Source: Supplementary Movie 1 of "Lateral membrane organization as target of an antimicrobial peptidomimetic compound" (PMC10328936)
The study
The authors use high-speed atomic force microscopy (HS-AFM), simulations and leakage assays to ask how AMC-109, a cationic antimicrobial tripeptide mimic, acts on bacterial membranes. Their model is a supported membrane made from lipids extracted from Staphylococcus aureus (strain RN4220); there are no living cells in the movie.

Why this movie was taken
It is the untreated reference, with no AMC-109 added. Ordinary AFM had shown regions of different thickness that looked smeared, so the authors moved to faster imaging. A membrane patch lies on mica in PBS buffer. Nothing is fluorescent: colour reports height, from 0 nm (black) to 8 nm (white). Mica is black, the membrane dark gold, and the lateral lipid domains light yellow. The dark blue dot is drawn on by the authors to mark one domain in each frame. Single panel, 0.3 s per frame, clock printed from 0.0 to 17.4 s, scale bar 100 nm.

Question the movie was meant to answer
In an untreated membrane, what do the lateral domains do over seconds, in position, size, shape and contact with each other?

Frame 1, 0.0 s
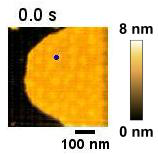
A single sheet of S. aureus lipids lies on mica as a supported bilayer, with no cell, wall or metabolism to organise it, so any lateral pattern must come from the lipids and their contact with support and buffer. From other work, S. aureus extracts contain mainly phosphatidylglycerol, lysyl-phosphatidylglycerol, cardiolipin and glycolipids, a mixture that forms small mobile domains (PMC11440642); branched acyl chains help keep it fluid (PMC5082858). The carotenoid staphyloxanthin is probably scarce, because RN4220 descends from a line with a defective SigB activator (PMC3786944), and a sister strain is unpigmented (PMC4949386). Lipids that pack more tightly stretch their chains, so an ordered domain stands slightly taller than its surroundings, which is the difference the tip reads.

At the start the patch is continuous, with no visible holes. It ends against bare mica in nearly straight stretches joined by a blunt corner, a shape that line tension alone should round off, so mica adhesion probably holds parts of the edge. Its height falls within the 8 nm range, consistent with one bilayer. Within it, faint taller spots, roughly 20 to 30 nm across and some 60 nm apart, grade into the thinner membrane; the marked domain lies well inside the margin. The weak contrast probably means a small thickness mismatch, or domains moving during the scan. The coming seconds test whether untreated domains stay fixed or drift, reshape and merge.

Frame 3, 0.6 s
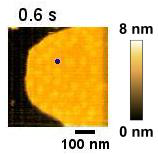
The marked domain is not pinned to the mica: it moves within the bilayer, about 25 nm deeper into the patch in the first 0.3 s, then roughly 10 nm back toward the side margin in the next. The margin stays nearly in place, shifting only by several nanometres without following the domain, so stage drift alone does not explain the steps. The change of direction suggests thermal wandering, but two steps cannot prove it.

Steps this size imply, very roughly, a few hundred nm² per second. Single lipids in supported fluid bilayers typically diffuse over a thousand times faster, so the domain probably moves as a collective patch slowed by drag from the support.

The surrounding faint taller areas also redistribute between scans. With such weak contrast, lipids dissolving from one ordered patch and packing into another nearby could mimic movement, and I cannot identify a clear merger. The sheet remains continuous.

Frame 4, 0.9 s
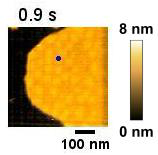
The marked domain keeps wandering, moving about 16 nm, mostly parallel to the nearby side margin rather than continuing its last step toward it. The margin's blunt corner shifts slightly the opposite way, so whole-stage drift again fails to account for the motion. Three unequal steps in differing directions fit thermal diffusion better than steady flow, and still imply only a few hundred nm² per second. That estimate is rough, because the authors placed the marker on a weakly contrasted domain and may be several nanometres off.

The sheet's outer edge changes shape locally by several nanometres while the patch stays continuous. Lipids there probably exchange places easily, with line tension limiting how far the edge can bulge, although tip contact or scan noise could add to this.

Other faint thicker areas again occupy different places, but they keep about the same width and height contrast. That suggests domains moving rather than dissolving; they shift too far between scans for me to trace each one or call a merger or split.

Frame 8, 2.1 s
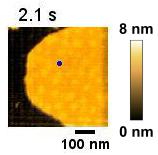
The marked domain keeps wandering through the sheet without settling at one spot, as expected of a thermally driven patch. Over 1.2 s it steps about 15 nm obliquely toward the side margin, barely moves, travels roughly 20 nm parallel to that margin, then turns about 16 nm deeper into the patch. Its path totals some 55 nm, yet it ends only about 26 nm from where it began, which favours diffusion over steady flow. Both values suggest roughly 150 to 200 nm² per second, although marker-placement error inflates the short steps. The margin holds within several nanometres, so the support is not carrying the domain along.

If friction acts on every lipid touching the hydration layer over the mica, drag should grow with domain area, and a patch of a thousand or so lipids could plausibly move this slowly. Individual lipids probably still enter and leave within milliseconds, so the domain may persist as a pattern, not a fixed set of molecules. Neighbouring thicker areas also rearrange, without a resolvable merger.

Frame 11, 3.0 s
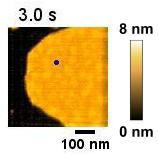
The marked domain stays mobile, but its motion is uneven: it moves about 26 nm toward the side margin in 0.3 s, then takes two steps of about 7 nm that together bring it roughly 10 nm back inward. It ends about 16 nm from its 2.1 s position. Random motion readily gives such a mixture, and these three steps again imply roughly 200 nm² per second. The small steps approach marker-placement error, so I cannot call them trapping; the large one could also reflect the authors picking out a neighbouring domain. During it, the nearby side margin hardly moves, so drift does not explain it.

Neighbouring domains change places between scans without visibly growing or fading, and with no merger I can follow. A small thickness mismatch probably leaves little line tension at their borders, and so a weak drive to coalesce. The sheet's open edge, where chains must be shielded from water, should cost more energy. It is not fixed, however: the lower oblique edge draws in locally by about 10 nm from 2.4 to 3.0 s, through lipid flow along the rim, loss of adhesion or tip contact.

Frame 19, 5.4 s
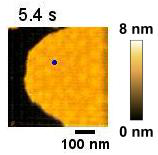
The marked domain keeps moving but makes little net progress: it jumps about 22 nm obliquely deeper into the patch, returns 15 nm toward the side margin, and keeps alternating inward and outward in steps of about 10 to 20 nm. It finishes only about 10 nm from its 3.0 s position after a path of some 130 nm.

This corrects my earlier estimates: free diffusion at 200 nm² per second would typically carry it about 40 nm in 2.4 s, so short steps probably overstate its long-range mobility. Marker-placement error, or a fluctuating border that shifts the apparent centre, makes steps that cancel in just this way. Crowding by neighbouring domains, or weak mica adhesion, could also hold it in a local region, and chance return remains possible.

Neighbouring domains keep changing places, but I can follow no merger. The sheet's edge does change more lastingly: the lower oblique edge first refills, then from 4.8 s draws in by roughly 15 to 20 nm beside the side corner and leaves a notch, about 1,000 nm² of membrane. The sheet inside it stays unbroken, so lipid probably flowed away along the rim or into the patch, or was displaced by the tip.

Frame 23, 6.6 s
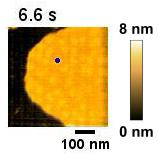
The marked domain is still making local excursions rather than travelling. It moves about 21 nm obliquely deeper into the patch, swings some 30 nm along the side margin, reverses by about 26 nm, then shifts only about 10 nm. It finishes roughly 5 nm from where it was 0.9 s earlier and 18 nm from its 5.4 s position, after an 85 to 90 nm path.

These partly cancelling steps strengthen the earlier view that short steps overstate long-range mobility. Neighbouring domains could be caging this one, or weak mica contacts could draw it back. However, the largest swings match a domain's probable width, so lipid packing might also be strengthening and fading at adjacent sites, with the authors marking whichever thick area stands out.

Neighbouring thick areas redistribute, and I can follow no merger. The margin ripples by several nanometres along its upper oblique stretch while the patch stays continuous, so the domain rearranges without net loss of membrane.

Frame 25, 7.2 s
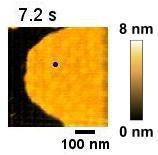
The marked domain now drifts the same way in two successive steps instead of doubling back. It moves about 14 nm obliquely toward the side margin and then about 11 nm parallel to it, ending roughly 23 nm from its 6.6 s position. Random diffusion often gives two aligned steps, so this does not show directed flow. It does suggest that any cage of neighbouring domains is loose or itself rearranging. Each step is smaller than the domain's probable width, so this stretch fits one thick patch moving better than a jump to a new site. The side margin near it holds within a few nanometres, so drift could contribute little to the motion.

The sheet's outline is steady in these 0.6 s, including the notch on its lower oblique edge. Neighbouring domains change places while their number and contrast stay level, without a merger I can follow. The ordered patches therefore seem to travel through the fluid membrane rather than melt and reform, although I cannot follow each one.

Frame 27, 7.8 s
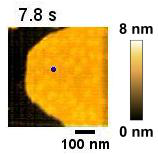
The marked domain keeps moving without the back-and-forth reversals that dominated before 7 s. It steps about 19 nm, mostly along the side margin, then turns roughly a right angle and moves about 15 nm toward that margin, ending some 26 nm from its 7.2 s position. These steps neither persist in one direction nor cancel. Both the steps and the net displacement give roughly 250 to 300 nm²/s, as free diffusion would, so any caging is probably intermittent rather than a permanent tether to the mica. Two steps are weak evidence, though.

During the second step, the tip of the bulge in the side margin draws in by about 5 nm, opposite to the domain's motion, so drift does not explain it. Line tension would favour this flattening, but one scan cannot separate it from edge jitter. The notch on the lower oblique edge persists, perhaps held by mica adhesion. Neighbouring domains keep the same contrast and spacing while their positions change, and their soft borders show no contact or merger I can follow.

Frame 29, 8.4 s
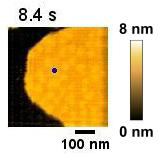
The marked domain resumes back-and-forth motion. It moves about 15 nm deeper into the patch, away from the side margin, then turns mostly back by about 11 nm, leaving it only about 8 nm from its 7.8 s position. The steps alone suggest roughly 150 nm²/s, but the net displacement gives far less. This fits intermittent confinement by neighbouring domains or the support, though two steps, marker error or a fluctuating border could give the same result.

At 8.1 and 8.4 s the membrane around the marked domain stands taller on average, with several thick patches lying within about 50 nm of it. Contrast in the sheet is as strong as before, so this probably reflects domains crowding together by chance, not packing that weakens or spreads. Some may touch, but without a resolved border I cannot call it a merger.

The side margin's bulge returns by about 5 nm, so the flattening at 7.8 s was a reversible edge fluctuation or scan noise, not lasting relaxation by line tension. The notch on the lower oblique edge persists and the patch stays continuous.

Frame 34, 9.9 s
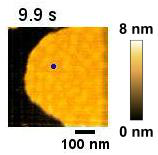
The marked domain stays mobile but loosely confined. Its five moves are similar in size, about 14 to 20 nm each: deeper into the patch, back toward the side margin, obliquely inward, toward the margin again, then mostly along it. An 85 nm path leaves it only about 20 nm from its 8.4 s position. The steps imply roughly 250 nm²/s, the net displacement well under 100, which again fits crowding by neighbouring domains or support drag, though marker error and chance could contribute.

The taller surroundings seen at 8.4 s have not lasted. Thinner membrane now lies close beside the domain, so its neighbours probably drifted near and apart again without forming a stable merger.

The blunt corner between the side and upper oblique margins persists until 9.6 s, then within one scan draws in by about 10 to 14 nm and looks rounder at 9.9 s. Line tension would favour this, perhaps after an adhesion point let go or the tip touched it, but one scan cannot show lasting relaxation. The patch stays continuous.

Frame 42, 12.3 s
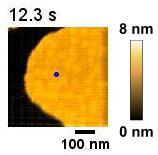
The marked domain has travelled further, which weakens the case for confinement. It first moves toward the side margin and back, then obliquely deeper, reverses, and returns inward, in moves of about 5 to 22 nm. Between 12.0 and 12.3 s it moves about 25 nm along the side margin, ending some 42 nm from its 9.9 s position. Over 2.4 s that gives nearly 200 nm²/s, close to the roughly 250 implied by the steps and unlike the 10 nm net shift from 3.0 to 5.4 s. Any cage is therefore temporary, and fixed mica adhesion looks unlikely. However, the last step supplies about half the net displacement and could reflect relabelling of a neighbouring thick area.

Thicker patches and thinner lanes keep rearranging, but I can follow no merger. The corner of the sheet stays rounded: where it stood blunt until 9.6 s, the edge has retreated by up to 16 nm, about 1,200 nm², and holds that arc from 10.2 s on. An adhesion point probably released, or the tip displaced the rim, and line tension then kept the shorter edge. The rest of the margin ripples by only a few nanometres, so internal mixing does not need the edge to move.

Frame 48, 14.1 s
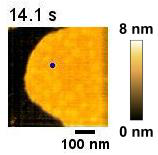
The marked domain now roams as if nothing holds it. It first steps about 21 nm obliquely toward the side margin, which takes it about 100 nm from where it began at 0.0 s, then reverses its motion along that margin, and covers some 42 nm in two aligned steps toward the upper oblique edge. It then moves about 26 nm toward the side margin, turns about 22 nm along it toward the upper edge, and slows to a 12 nm step inward. It ends about 50 nm from its 12.3 s position after a path of roughly 120 nm.

The steps and the net displacement both give about 350 nm²/s, as free diffusion predicts. With the previous interval, this further weakens the cage idea: the earlier returns were probably temporary crowding, marker error or chance. Steady flow remains unproven, since the path includes a reversal and sharp turns.

The margin shifts only by several nanometres, so drift cannot explain this travel. Neighbouring thick patches keep redistributing without a merger I can follow, suggesting that fluid surroundings give way as the domain moves. The patch remains continuous.

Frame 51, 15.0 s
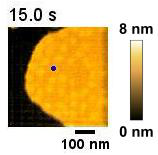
The marked domain falls back into reversing motion, so the earlier phrase "as if nothing holds it" was too strong. It barely moves at first (about 5 nm, within marker error), then steps about 23 nm obliquely toward the side margin and mostly returns with a 21 nm step inward. It ends only about 16 nm from its 14.1 s position. The steps imply nearly 300 nm²/s and the net displacement about 70, a mismatch that three random steps, brief crowding or a fluctuating border could each produce.

The margin's upper flank changes more lastingly: its convex arc draws in by roughly 8 to 10 nm by 14.4 s and stays straighter through 15.0 s. Edge lipids probably redistributed along the rim, although tip contact could have helped, since a brief streak crosses that edge at 14.4 s. The domain's outward step comes after this retreat, so the edge does not carry it. Neighbouring domains rearrange without a traceable merger, and no hole opens.

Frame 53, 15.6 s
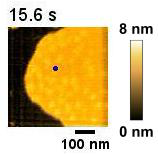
The marked domain slows but is not pinned: it moves about 16 nm deeper into the patch, then about 7 nm partly back, ending roughly 10 nm from its 15.0 s position. The steps imply only about 120 nm²/s, and the second is near marker error, so chance explains this lull as well as renewed crowding does.

The upper flank of the margin draws in locally by about another 8 nm, first straightening and then becoming slightly concave, while the side corner holds. Line tension alone should not make an edge concave. Uneven mica adhesion or tip contact could, as could edge fluctuations. In other bilayers, edge tensions near 10 pN would limit thermal ripples on this length to a few nanometres, so an outside push or drag is plausible.

The whole sheet, and most of all its lower part, reads higher at 15.6 s. The step between thick and thin membrane does not grow with it, so this is a shift in scan height, not new lipid packing. I see no traceable merger and no holes.

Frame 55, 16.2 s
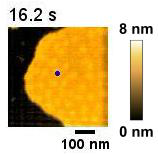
The marked domain ends its brief lull and moves about 18 nm deeper and along the side margin, then about 10 nm farther along that margin, ending roughly 27 nm from its 15.6 s position. These steps largely add up, but two aligned steps are still expected of thermal diffusion. They imply some 200 to 300 nm²/s, so the lull was probably chance or passing crowding rather than a lasting tether.

The upper flank of the sheet keeps drawing in, by about another 10 nm, and becomes plainly concave above a sharp side corner. Because the corner and lower edge hold nearly still, this is local retreat, not drift. Its persistence now argues against a reversible ripple. Mica adhesion probably pins the corner while tip contact or lipid flow along the rim displaces the flank; faint specks on the newly nearby mica could be dislodged lipid or noise.

The lower sheet no longer reads as high as at 15.6 s, as expected if that was a passing shift in scan height. Its small thick patches remain, at much the same contrast, without a traceable merger or hole.

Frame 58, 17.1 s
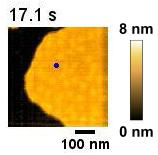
The marked domain makes its largest single move so far: about 36 nm along the side margin toward the upper oblique edge, then 20 nm farther, before returning about 15 nm. It ends some 40 nm from its 16.2 s position. Steps and net displacement both give roughly 450 to 530 nm²/s, so nothing visibly confines it here. The first step may exceed the domain's own width, however, so the authors could have followed a neighbouring domain.

The upper flank's concavity becomes shallower, not by refilling but because the rounded shoulder above it draws in by about 10 to 14 nm, mostly by 16.8 s, while the side corner stays put. Line tension would favour removing that convex shoulder, with adhesion probably still pinning the corner. The specks on the mica are gone, so they were noise or loosely held material.

Thick patches across the sheet change places at steady contrast, without a traceable merger.

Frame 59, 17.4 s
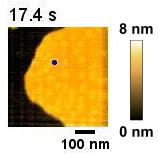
The marked domain reverses once more, moving about 18 nm obliquely toward the upper flank of the sheet and recovering most of its last backward step. This step implies roughly 270 nm²/s, within the range seen throughout. The margin shifts by only several nanometres and the side corner stays put, so the domain again moves within the bilayer rather than with it. The flank's shallow concavity persists without further clear retreat, consistent with the corner being pinned by mica adhesion.

Across 17.4 s, the untreated domains change places from scan to scan, so that within about a second the pattern no longer resembles itself. Yet their typical width, contrast and share of the sheet stay level, with no sign of growth, merging or dissolving. Thermal diffusion slowed by support drag, with brief crowding, probably explains most of the wandering. The membrane therefore keeps its lateral order as a population of small, separate, mobile patches, without fixed positions, although soft borders leave single contacts unresolved.

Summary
This supported bilayer of S. aureus lipids behaves as a fluid sheet with mobile lateral order. With no cell to organise it, lipid packing probably creates the slightly thicker domains, some 20 to 30 nm wide and about 60 nm apart. Thermal motion moves them and drag from the hydrated mica slows them. The marked domain takes steps of about 5 to 36 nm per 0.3 s, often reversing. It works back and forth from 3.0 to 5.4 s, ranges farther from 9.9 s, reaches about 100 nm from its start at 12.6 s, lulls near 15 s and moves back by 17.4 s to within about 27 nm of its start. Neighbouring domains change places throughout, but their typical width, contrast and share of the sheet stay level, and no hole opens. The edge loses membrane in three local, lasting steps: a notch in the lower oblique edge from 4.8 s, the blunt upper corner at 9.9 to 10.2 s, and the upper flank from 14.4 s, concave above a fixed side corner by 16.2 s.

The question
The movie answers most of the question. Position: domains move within the sheet. The marked one does so at 0.0, 3.0, 8.4 and 12.6 s while the nearby side margin stays nearly still, and the pattern of all the others loses its resemblance to itself within about a second. The track rests on one author-placed marker, which may sometimes have switched domain. Size and shape: the population shows no noticeable change. The typical width, the height contrast and the thicker fraction (about a third of the sheet) have no trend; apparent brightening of the lower sheet at 15.6 s is a shift in scan height. The outline of any one domain is too soft to measure. Contact: domains come close, as around the marked one at 8.4 s, but are apart again by 9.9 s. I saw no lasting merger or split, and no coarsening. In the paper's movie with the disinfectant BAK, by contrast, domains gather into larger patches and then disappear.

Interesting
First, the marked domain wanders less than its steps predict. Single steps imply about 260 nm²/s, but displacement over 3 to 9 s implies only about 60. Marker error of several nanometres per scan could explain most of the gap, especially the alternating steps toward and away from the margin; crowding or the support may add to it. Confidence is moderate for the slower value and low for the cause. Blind tracking of many domains at faster frame rates, on mica and on a polymer cushion, would test this.

Second, the sheet's edge retreats in bursts: about 1,000 nm² at the lower notch, 1,200 nm² at the corner and 2,500 nm² at the upper flank, while the side corner holds. Local adhesion probably pins the corner; tip contact, loss of adhesion or lipid flow along the rim could move the rest. Retreat is clear, its cause is not. Varying tip force and scan direction would help.

Third, domains meet often yet do not coarsen. Low border line tension, repulsion between anionic domains or near-critical fluctuations could keep them small; their fairly even spacing hints at repulsion. Confidence is low over 17 s. Longer recordings, with temperature and salt varied, would separate these.

